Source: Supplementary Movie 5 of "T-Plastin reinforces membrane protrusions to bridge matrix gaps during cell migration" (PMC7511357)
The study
The authors place human umbilical vein endothelial cells (HUVEC, hTERT-immortalised) on micropatterned matrix with non-adhesive gaps, and test how cells deal with the gaps and whether the actin-bundling protein T-Plastin plays a part.

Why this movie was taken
To follow T-Plastin in live cells on gapped matrix. The cells express T-Plastin-mRuby3 and F-tractin-mCitrine (an F-actin reporter); no drug or knockout is mentioned. Cells were added to a ladder of labelled fibronectin stripes (design 2 µm x 20 µm) separated by 4 µm gaps of PLL-PEG, to which cells cannot adhere. Three stacked panels show the same field: top, T-Plastin-mRuby3; middle, F-tractin-mCitrine; bottom, the T-Plastin/F-tractin ratio, yellow for high and blue for low. The white outlines in the bottom panel are probably the fibronectin stripes, though no label says so. One frame every 30 s; printed clock 00:00 to 235:00 (min:s). Scale bar 10 µm.

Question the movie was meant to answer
Where in a cell on gapped matrix is T-Plastin found relative to F-actin, and does this change over time?

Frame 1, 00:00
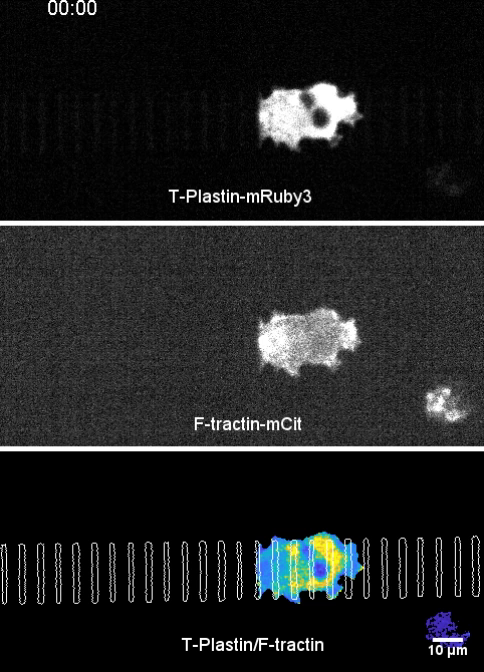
An endothelial cell crawls by polymerising actin against its front membrane, while integrins grip the matrix so that growth pushes the edge outward instead of slipping rearward. Here grip is available only on 2 µm fibronectin stripes, so to advance the cell must extend a protrusion across 4 µm of PLL-PEG without adhesions beneath it. T-Plastin binds and bundles actin filaments (PMC8257523), which could stiffen such an unsupported protrusion. Dividing T-Plastin by F-tractin asks whether T-Plastin is enriched beyond what local F-actin would predict.

The cell has already spread over about six stripes, roughly 35 µm, so it is bridging several gaps. One end is blunt and lies along a stripe, while its sides bear short points, probably held at stripe ends. F-tractin is strongest toward the blunt end, suggesting an actin-rich lamella there, but one frame cannot show which way the cell is moving. T-Plastin fills the cytoplasm and is excluded from two round compartments, perhaps nucleus or vacuoles. The ratio is highest around these and low at the blunt end, so T-Plastin is not yet enriched at that edge. The high central ratio may partly reflect soluble T-Plastin in thicker cytoplasm. A small, irregular body off the ladder carries F-tractin but little T-Plastin; with no matrix under it, it is probably an unattached cell or fragment.

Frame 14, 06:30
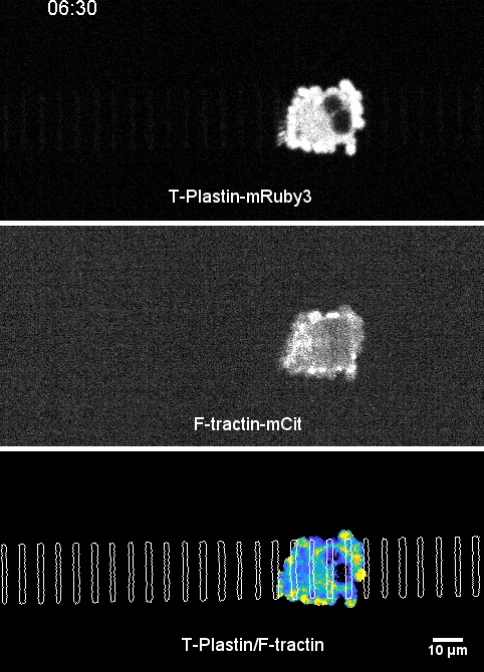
The cell shortens and switches from thin pointed edges to blebbing. Its blunt end withdraws by about one stripe spacing while the opposite end makes no lasting advance, so its length falls from about 35 to 29 µm. Its footprint barely changes, because the edge bulges out elsewhere. Thin T-Plastin-containing strands, probably retraction fibres, trail from the withdrawing blunt end. That end's actin therefore did not mark a productive leading lamella.

From about 04:00, rounded bulges appear along the sides, then around much of the cell, changing between frames. They are probably blebs: actomyosin contraction raises pressure, and membrane separates from cortex, letting cytoplasm flow in. Several are rich in T-Plastin relative to F-tractin, so the high ratio shifts from the cell centre to the periphery. In newborn blebs this could simply be soluble T-Plastin in actin-poor cytoplasm, rather than bundling. Bright F-tractin patches along the edge by 06:30 are consistent with cortex reassembling, which normally halts blebs. No stable bridge to a new stripe has formed.

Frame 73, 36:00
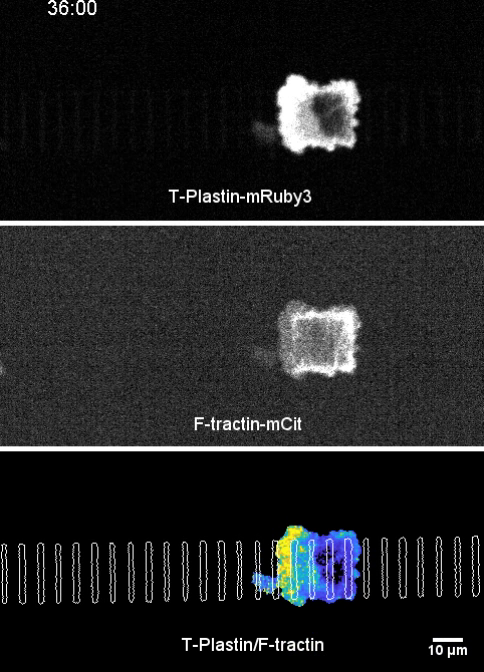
The cell stays anchored on about four stripes while it builds a contractile actin frame and probes outward from it. From about 14:30, and sharply by 26:00, F-tractin marks an almost square border along the stripe ends and outermost stripes, probably actomyosin bundles pulling between adhesions. The T-Plastin ratio is low on this frame, so T-Plastin does not simply follow the densest actin.

Instead, T-Plastin-rich, F-tractin-poor lobes bulge beyond the frame. They shift around the cell, from one corner at 11:30 to a side flank at 21:00, then by 31:00 to the end that withdrew earlier, so polarity is still unsettled. This could be soluble T-Plastin filling blebs, or T-Plastin on sparse new actin; the ratio alone cannot decide.

None of these lobes takes hold of a further stripe. A thin process pointing off the ladder at 26:00 lasts only one frame, so a failed protrusion cannot be told from a passing fragment. The faint shape touching the T-Plastin-rich end at 36:00 is not a protrusion: it drifts in from outside at 32:30, slides around the cell and is leaving by 36:00, as an unattached, F-tractin-bright body also did at 12:30–16:00.

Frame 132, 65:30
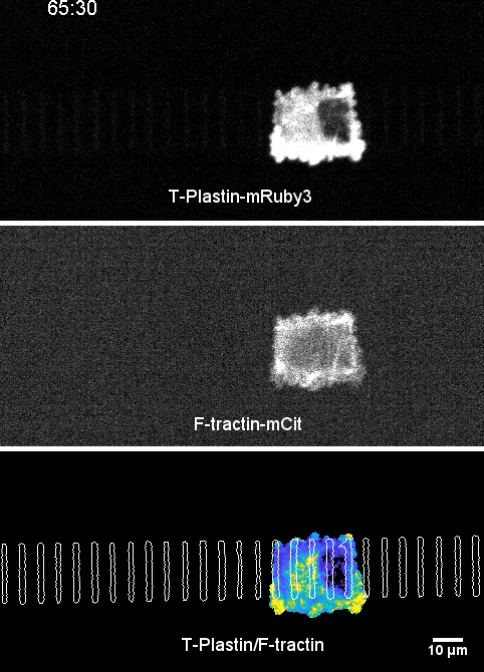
The cell gains one stripe at the end where its lobes kept appearing, giving the first bridge in this movie to outlast its lobe. At 41:00 the T-Plastin-rich lobe lies along a side flank. From 44:00 it pushes out of the neighbouring corner, by 46:00 it crosses the gap over part of that end, and by 51:00 it spans most of the stripe's length and overhangs the following gap. The overhang then draws back while F-tractin builds a border along the new stripe, and by 60:30 the ratio there is low. Adhesions probably formed and anchored contractile bundles, extending the actin frame.

T-Plastin enrichment therefore accompanies the crossing and fades as the edge stabilises, which fits T-Plastin supporting young, unsupported actin, although soluble T-Plastin in an actin-poor lobe would look similar.

The opposite end keeps its grip, so the cell has spread to five stripes rather than migrated. High ratio moves to that end at 60:30, then to a side flank and its corners at 65:30; polarity remains unsettled.

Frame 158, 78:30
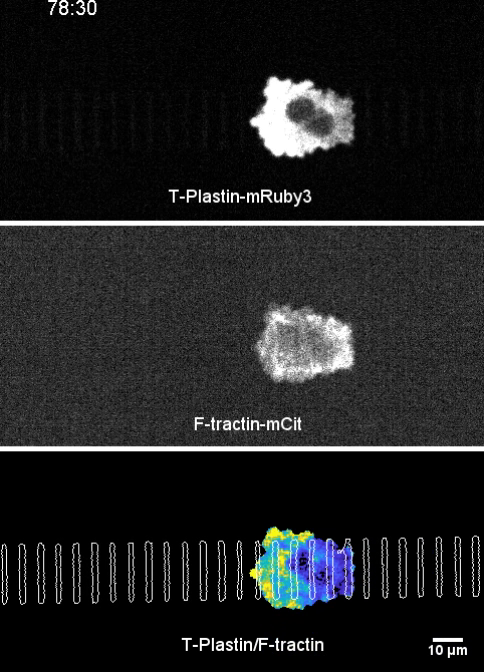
The cell has begun to polarise: T-Plastin-rich protrusion gathers at the end away from the two round compartments, while the other end becomes a narrow, actin-rich trailing side. The high ratio leaves the side flank after 67:30, and from 74:00 it holds across the advancing end. That end bulges over the gap, and by 78:30 a T-Plastin-rich tip reaches the next stripe. F-tractin is weak in this lobe, with no clear border along the stripe yet, so attachment is uncertain.

The opposite end still grips its stripe but tapers from about 70:00, with strong F-tractin and a low ratio, probably from actomyosin contraction. The round compartments shift about 8 µm toward the lobe, so the cell body moves before the rear lets go.

Contraction could be driving cytoplasm forward, filling the lobe with soluble T-Plastin; alternatively, T-Plastin is bundling sparse new actin there. The lobe's persistence favours some actin support but does not prove it.

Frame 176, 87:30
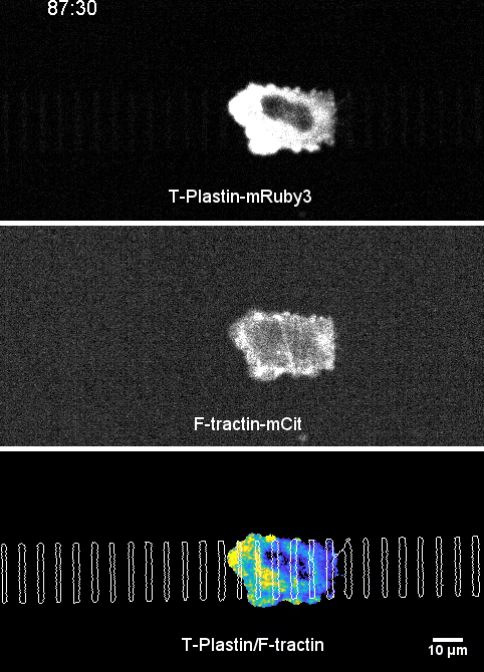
The cell now truly migrates, completing one full step along the ladder: its front gains a stripe and its rear gives one up. The leading end crosses the gap by about 81:30 and then stalls along the next stripe until 86:00. During this stall the trailing edge thins into points at 83:00 and withdraws to the neighbouring stripe by 86:00, leaving fine strands, probably retraction fibres still held by old adhesions. The front does not slip back as the rear detaches, so it probably has grip, which makes attachment of the 78:30 lobe likely.

The round compartments travel about one stripe spacing forward with the cell body. F-tractin re-forms a straight border at the new rear, consistent with contractile bundles anchored there.

At 87:30 a T-Plastin-rich lobe pushes from one front corner over the next gap. High ratio has stayed at this end throughout, so polarity is now stable. Soluble T-Plastin could still contribute, but such persistence is unlike the wandering blebs seen earlier.

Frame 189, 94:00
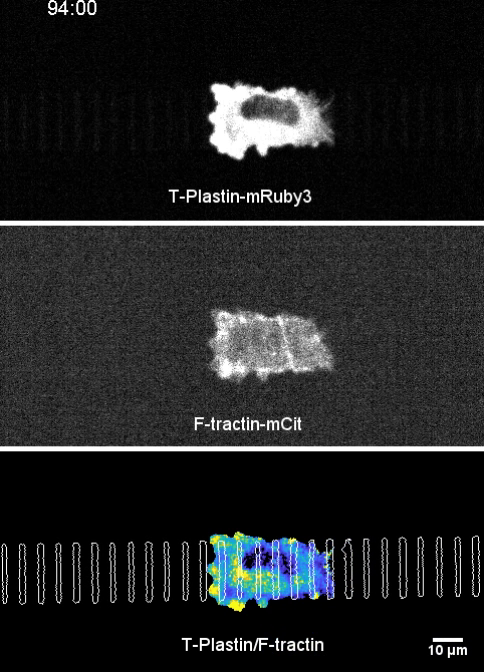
The cell begins a second step along the ladder, with its front capturing another stripe while its rear only starts to let go. The corner lobe broadens at 88:30 and pauses, then a T-Plastin-rich tip pushes past the stripe by 91:00. The rest of the edge catches up by 93:00, so the bridge starts locally and spreads sideways, perhaps as adhesions form along the stripe.

By 94:00 F-tractin strengthens along this straightened, pointed front, and the high ratio breaks into patches there. This again fits T-Plastin enrichment fading as actin builds up, although dilution of soluble T-Plastin would look similar.

The rear peels from one corner, leaving fine strands, while the other corner still holds, so the cell stretches from about 36 to 42 µm. A transverse F-tractin bundle stays nearly fixed over the matrix while the body advances past it, probably because adhesions anchor it. The "two round compartments" now form one elongated outline that has moved forward, so they are more likely a single lobed nucleus.

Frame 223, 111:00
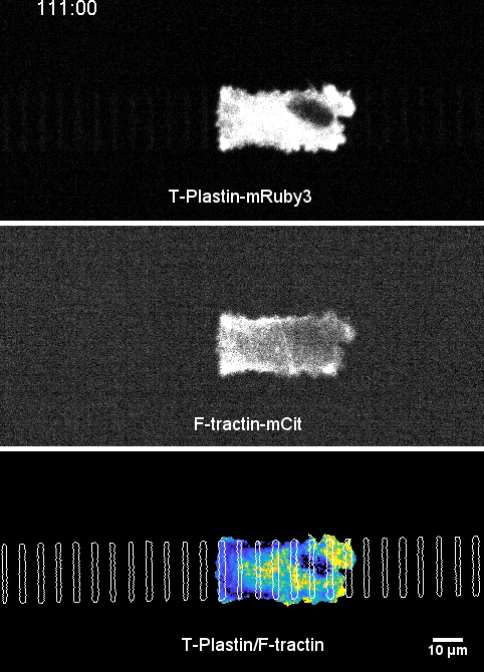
The cell reverses polarity: its attempted second step stalls, and the half-detached rear becomes the new front. A T-Plastin-rich lobe still bulges from the old front toward the next stripe at 98:00 but has gone by 101:00, so it never took hold. That end draws its overhang back onto a stripe and builds a straight, F-tractin-rich border with a low ratio. The opposite corner, which never let go, swells into a T-Plastin-rich lobe from about 102:00. By 105:30 this spreads along that end, and by 111:00 a lobe from the other corner crosses the gap and covers part of the next stripe.

The nucleus drifts toward the old front until about 98:00, stays put, then from about 103:00–104:00 moves roughly 15 µm toward the new front, fastest after 105:00, and shortens into a single oval, supporting one nucleus. Since protrusion comes first, by only a minute or two, nuclear movement probably does not start the reversal. Contraction at the new rear probably drives cytoplasm and nucleus forward, which could also fill the lobe with soluble T-Plastin.

T-Plastin enrichment switches ends with the protrusion, so it tracks the active edge. My 87:30 claim of stable polarity was premature.

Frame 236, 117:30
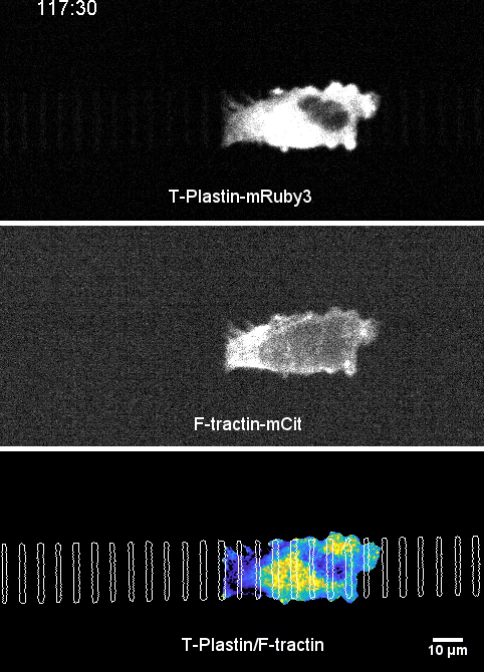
The reversed cell now commits to its new direction: the front secures one stripe and reaches past the next while the old front empties and begins to detach. The corner lobe spreads along its stripe by 114:00, repeating the local-then-sideways crossing. From 115:30 a small, narrow-necked knob pushes out from mid-front, then enlarges, and by 117:30 it overlaps the next stripe and extends beyond it. Its round shape suggests a bleb-like start, and its attachment is uncertain.

The knob's ratio is high at first but mostly moderate by 117:30, perhaps as actin fills it. The highest ratio now lies in the cell body and one front flank, so T-Plastin enrichment is not exclusive to the crossing tip; soluble protein in thick cytoplasm probably contributes.

At the rear, T-Plastin dims while F-tractin stays strong, consistent with contraction squeezing cytoplasm forward from a thinning, actin-rich tail. One corner peels off, leaving fine strands, while the other holds, so the cell lengthens. The nucleus advances roughly 4–5 µm and looks lobed again.

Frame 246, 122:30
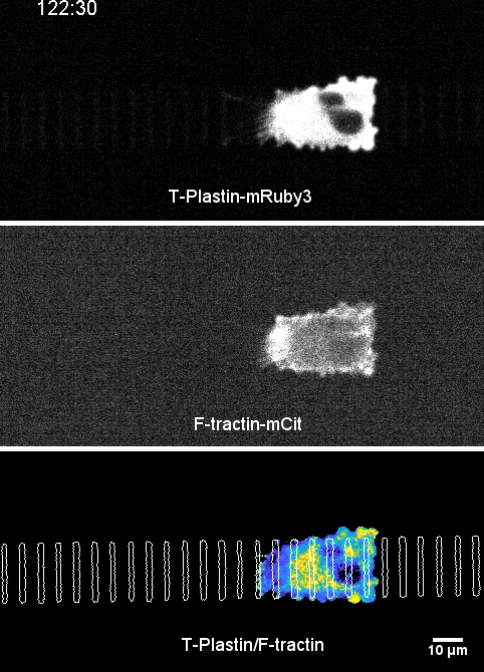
The cell completes the step: its rear lets go rapidly, and its front consolidates on the newly reached stripe. The trailing edge recoils about 7 µm by 118:30, then slows, withdrawing by two stripes overall. Fast recoil is what built-up tension would produce once the last corner adhesion fails. Fine T-Plastin-containing strands still run back toward the ends of the abandoned stripe, probably retraction fibres.

The narrow knob shortens and merges into the front as the neighbouring edge catches up. By 120:00 F-tractin lines a straight border along that stripe, and the edge holds through the recoil, so the front very probably has grip. The ratio along this border is now mostly moderate, with small T-Plastin-rich bulges at both corners; F-tractin remains concentrated in the low-ratio rear. T-Plastin enrichment again favours the exploratory margin, but the high mid-body ratio still limits that reading.

The nucleus moves forward and its cleft deepens. An F-tractin streak appears near the cleft from 121:00, perhaps a bundle indenting it.

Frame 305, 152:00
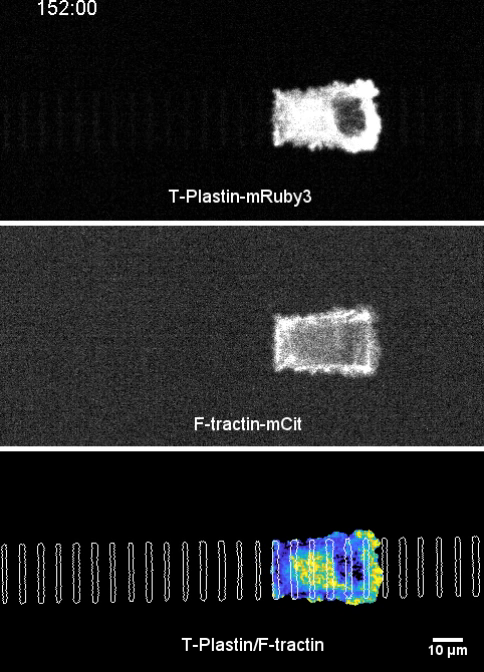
The cell pauses for nearly 30 minutes, holding about six stripes while it rebuilds a contractile frame and probes from both ends. The rear recoil has ended by 127:30 at a stripe, and F-tractin then outlines an almost rectangular border, consistent with actomyosin bundles under tension between adhesions at both ends.

T-Plastin-rich bulges leave the front corners, are weak at 137:00, then appear at both rear corners by 147:00, so the new direction was less committed than I wrote at 117:30. The rear bulges are gone by 152:00, leaving an F-tractin-rich, low-ratio edge. At the front, a broad T-Plastin-rich lobe now bulges beyond the F-tractin border into the gap, just reaching the next stripe; attachment is uncertain.

T-Plastin enrichment again follows probing, whether as bundler of sparse actin or as soluble filling. Yet the ratio stays high behind the nucleus, where no edge is advancing. The nuclear cleft smooths out, so the indentation was reversible, perhaps as squeezing eased.

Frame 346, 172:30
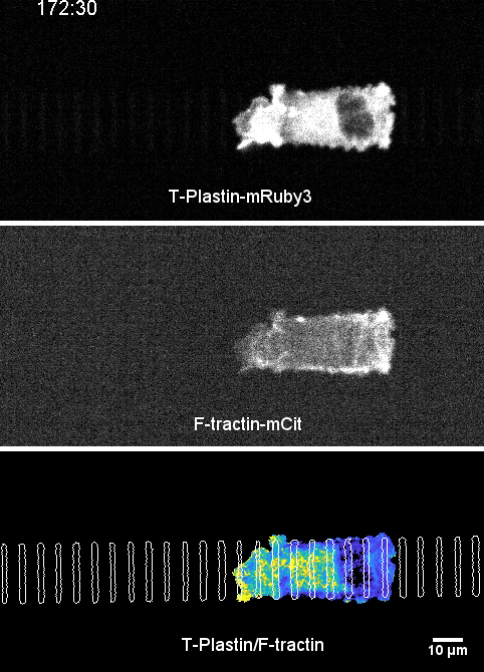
The cell first secures a stripe at its front, then launches its largest protrusion from the opposite end, so its polarity turns again. The broad lobe at the front draws back slightly by 155:30. A T-Plastin-rich corner lobe then crosses by 159:00 and spreads sideways along the stripe by 162:00, and the rest of the edge has filled in by 165:30. As F-tractin borders this edge, its ratio drops, repeating the earlier sequence.

The former rear keeps its stripe but becomes ragged and gradually loses its strong F-tractin border. A thin strand extends from it by 169:00; a lobe swells at the strand's base from 170:30, and by 172:30 this end has surged about 12 µm, passing one stripe and reaching a second. Loss of the contractile border may have permitted this. F-tractin is faint in the lobe and its ratio is high, especially at the tip; such rapid filling could carry soluble T-Plastin, so bundling is unproven, as is attachment.

The cell stretches from roughly 36 to 54 µm, and since 169:00 its footprint has grown by about a sixth, so it is spreading as well as shifting. Its nucleus first drifts about 3 µm toward the newly secured stripe and does not follow the surge, so protrusion again precedes nuclear translocation; the nuclear cleft has returned.

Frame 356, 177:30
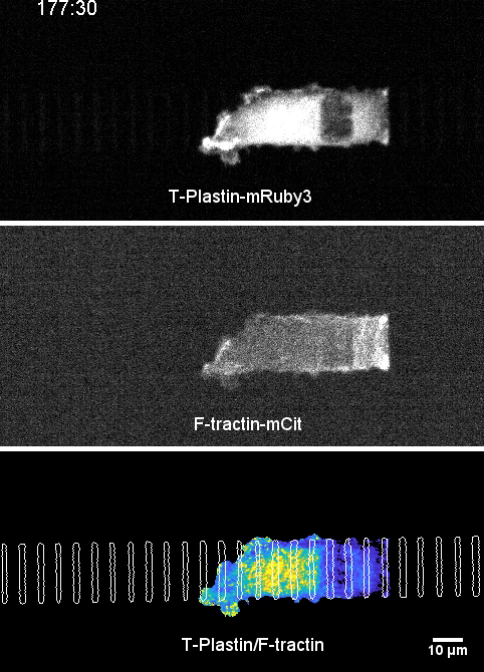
The cell turns its sudden protrusion into migration, pushing the new front forward in bursts while its body follows. The front alternates between rounded lobes (174:00, 177:30) and thin spikes (173:30, 175:00, 176:30), yet its tip gains about two more stripes with little net loss. Unlike the earlier bright, swollen lobes, these are thin and T-Plastin-dim inside with bright edges, so they may be lamellipodia that ruffle back and refill; blebs collapsing around held points remain possible, and 30 s frames cannot separate the two. The advance is lopsided, led along one side of the ladder, and the broader edge follows. The footprint widens until about 174:00 and then stays constant, so spreading gives way to displacement.

The 174:00 lobe has a high ratio and faint F-tractin. By 175:00 F-tractin marks the collapsed edge and the ratio falls. T-Plastin is bright in several thin spikes, which hold little cytoplasm, so this favours actin-bound protein over soluble filling. The highest ratio, however, stays in the thicker body ahead of the nucleus.

The nucleus now advances steadily by about 6 µm. The rear draws in its overhang and straightens on a stripe, F-tractin-rich and losing T-Plastin, probably as contraction squeezes cytoplasm forward. It still grips, so the cell stretches to roughly 62 µm.

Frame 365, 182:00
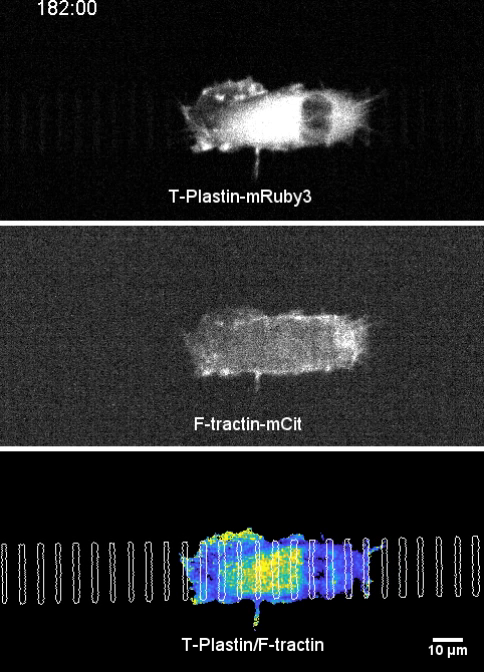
The cell completes a full step: its front secures about one more stripe, its nucleus moves roughly 7 µm, and its rear lets go, leaving its length near 62 µm. The front first collapses to an actin-rich edge with spikes at 178:00, then re-expands, and by 180:30 a thin sheet reaches across most of a stripe's length. Only then does the rear fray and taper, withdrawing by 181:00 and leaving fine strands, probably retraction fibres. The front holds as the rear detaches, so it probably has grip.

By 182:00 the leading sheet is broad and has a mostly low ratio inside, while its bulging side margin is T-Plastin-rich, with bright T-Plastin spots. Such enrichment at a thin rim favours actin-bound T-Plastin; the high ratio persisting in the thicker body is still probably partly soluble protein.

A spike about 10 µm long also appears off the ladder after 181:00, T-Plastin-rich toward its tip. It could be a filopodium or the remnant of a collapsed bleb.

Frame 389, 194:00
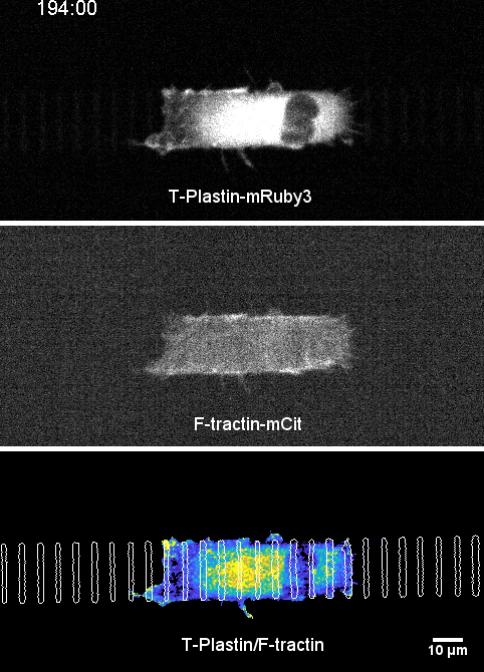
The cell completes another step, but more slowly: its rear shortens first and its front then gains about one stripe, leaving its length near 62 µm apart from a slender leading tip. A T-Plastin-rich corner lobe crosses at 184:00 and collapses to spikes by 186:00, so enrichment does not guarantee a lasting bridge. From 188:00 the same corner sends out a thin point that persists and reaches roughly two stripes beyond the main edge. The sheet fills in behind it, with the opposite corner catching up last, probably as adhesions form sideways along the stripe.

This advancing sheet has a mostly low ratio, with T-Plastin-rich patches only at its rim and corner. The side lobe flattens into a straight, F-tractin-rich border and loses its high ratio, as in earlier consolidations.

The rear settles on its stripe by 186:00 and holds. Its strong F-tractin then fades while the ratio rises behind the nucleus, perhaps as contraction eases and cytoplasm returns. The nucleus advances about 5 µm, mostly early, and regains its cleft.

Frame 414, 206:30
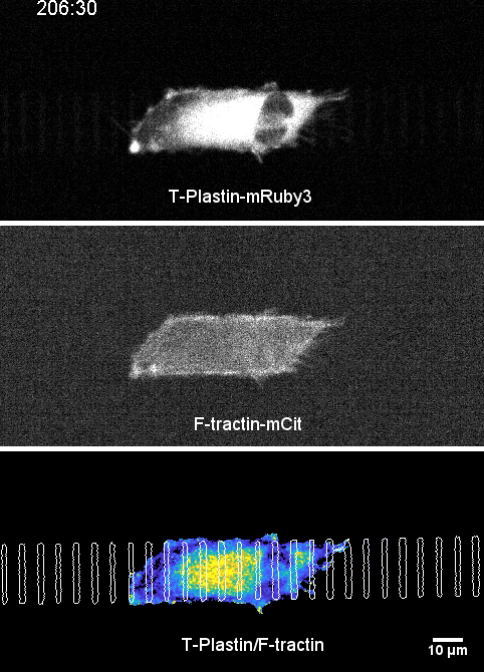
The cell begins another step, consolidating an oblique front while its rear peels from one corner. The slender leading tip gains only about 4 µm, enough to settle on the next stripe by about 200:00, while the sheet behind it broadens into a wedge; the opposite front corner stays two to three stripes back. That tip therefore acted as a guide for filling, probably through adhesions at its stripe.

From about 194:00 the rear corner on the same side as the leading tip recedes, roughly 10 µm by 200:00 and 15 µm by 206:30, leaving fine strands, probably retraction fibres. The other rear corner stays held as a narrowing tail, so the cell is skewed between a leading tip and a tail at opposite corners. This slow peeling suggests adhesions failing in sequence, unlike the earlier fast recoil. The nucleus advances about 8 µm and its cleft deepens, and the T-Plastin-rich cytoplasm behind it shrinks, consistent with renewed contraction.

At 206:30 the leading corner has a bright T-Plastin spot, but F-tractin is also concentrated there and the ratio stays low to moderate. T-Plastin thus accumulates with actin rather than beyond it, while the highest ratio remains in the thick body.

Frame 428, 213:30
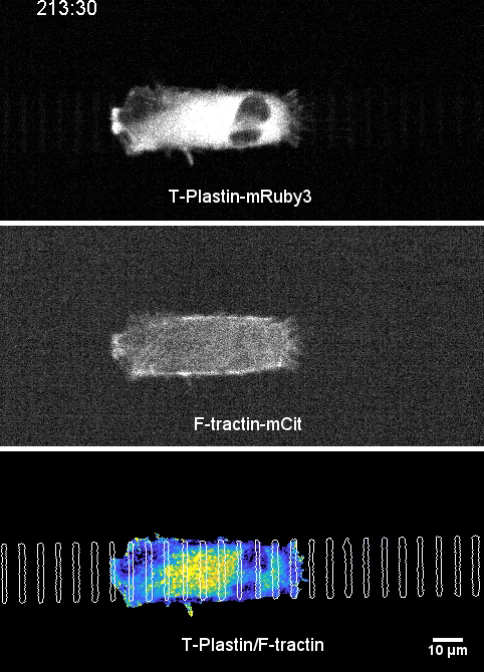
The cell completes this step by releasing its rear first, then squaring off its front and crossing another gap. The held tail thins at 207:30 and is gone by 209:00, leaving a blunt rear on a stripe with fine trailing strands. This end is much faster than the preceding corner peeling, as expected when the last few adhesions carry all the tension. The nucleus advances about 8 µm, still deeply cleft.

The lagging front corner then catches up by roughly two stripes as a thin, T-Plastin-poor sheet, while an oblique F-tractin line persists where the edge had been, probably an older bundle left behind it. A small knob from mid-front touches the next stripe by 211:00, broadens, and by 213:30 flattens along it. T-Plastin is bright at this contact, but F-tractin is too, so the ratio is only moderate, supporting accumulation with actin rather than enrichment over it.

Thin side spikes with high-ratio tips come and go, probably for lack of grip off the ladder.

